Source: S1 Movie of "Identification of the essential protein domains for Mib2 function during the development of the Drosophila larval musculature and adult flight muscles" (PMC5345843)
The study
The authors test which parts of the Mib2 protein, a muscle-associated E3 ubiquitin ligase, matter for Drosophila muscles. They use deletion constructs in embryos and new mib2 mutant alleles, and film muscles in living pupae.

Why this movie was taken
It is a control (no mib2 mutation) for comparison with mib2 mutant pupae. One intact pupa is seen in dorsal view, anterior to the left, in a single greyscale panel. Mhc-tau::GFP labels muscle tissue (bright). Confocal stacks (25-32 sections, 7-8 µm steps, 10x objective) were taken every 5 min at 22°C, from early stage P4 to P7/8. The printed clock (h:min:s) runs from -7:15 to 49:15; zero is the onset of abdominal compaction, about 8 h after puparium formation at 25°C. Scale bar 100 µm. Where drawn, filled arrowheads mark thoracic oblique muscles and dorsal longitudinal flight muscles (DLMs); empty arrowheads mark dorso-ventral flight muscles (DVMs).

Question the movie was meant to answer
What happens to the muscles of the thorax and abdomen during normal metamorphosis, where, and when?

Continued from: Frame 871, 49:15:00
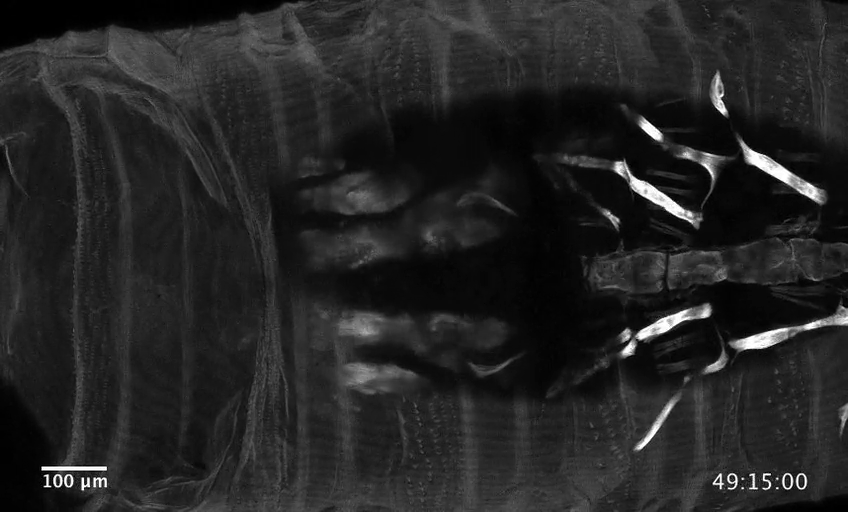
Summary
The pupa replaces larval crawling muscle with adult flight and abdominal muscle by choosing a fate for each fibre. At -7:15 most larval fibres are intact. Thoracic muscle breaks down within about 100 minutes, leaving three oblique templates per side, and some dorsal abdominal fibres detach from about -4 h. The spared abdominal fibres probably power compaction, strongest between 00:05 and 00:15, which tows the thorax backward. The long fibres are then destroyed too: they disintegrate from about 08:00, anterior segments first, and are nearly gone by 12:45. The obliques instead thin, reshape and mostly persist, even where they briefly look broken.

The templates become DLMs. They show lengthwise divisions from about 08:35, shorten and widen until 25:55 (to about 105 µm), then reach about 320 µm by 35:00, when DVMs are labelled. Rounded bodies, probably sarcolytes and haemocytes, largely disappear from the thorax by 40:15 and the abdomen by 44:45. Thin adult abdominal fibres appear beside the heart from about 42:30.

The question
The movie answers this partly: clearly for where and when dorsal muscles are lost, spared or reshaped, less clearly for how. Thoracic muscle is lost first, except the templates (-7:15 to 00:05). Abdominal loss comes in two waves, before compaction and again at about 08:00–12:45, matching the early midline and later lateral external obliques of other recordings [PMC4855724]; remodelled obliques remain at 25:55 and 49:15. DLMs are spindles at 06:35, compact at 25:55 and elongated by 35:00. Adult abdominal fibres are visible at 49:15.

DVM origin is unclear: only haze precedes the bands at about 28:00. Template splitting is supported but not proven. Myoblast fusion and tendon attachment are not resolved. Head eversion is not seen either, although in comparable recordings abrupt abdominal movement like that at 00:05 marks its onset [PMC4855724]. One pupa cannot show normal variation.

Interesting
1. The long abdominal fibres outlive their midline neighbours through compaction, then disintegrate from front to back within about three hours, starting about eight hours later. They may be kept as temporary motors: in other work, larval muscles that persist until pupal ecdysis drive its movements [PMC8331185], but this movie does not test which fibres matter. Silencing or ablating only these fibres should weaken compaction; manipulating ecdysone receptor in them would test what times their death.

2. Obliques that look broken become whole again: one is bridged between 15:25 and 17:05, and a lateral pair pinches off at 32:05–33:35 and is continuous by about 42:55. Dim signal in the first gap, and lateral pieces that never vanish in the second, favour a thin or hidden link over true breakage and regrowth, but I am only moderately sure. Finer optical sections, membrane and nuclear markers, and photoconversion of one fibre would distinguish these.

3. A thin, curved strand lies near the rear of the DLMs, on one side by about 38:35 and clearly on both from 41:45 to the end. The symmetry and persistence argue against debris. These could be wing hearts, the pumping muscles beneath the scutellum, or other small thoracic muscles; my confidence is low. A cardiac reporter such as Hand-GFP and later filming for pulsation would test this.

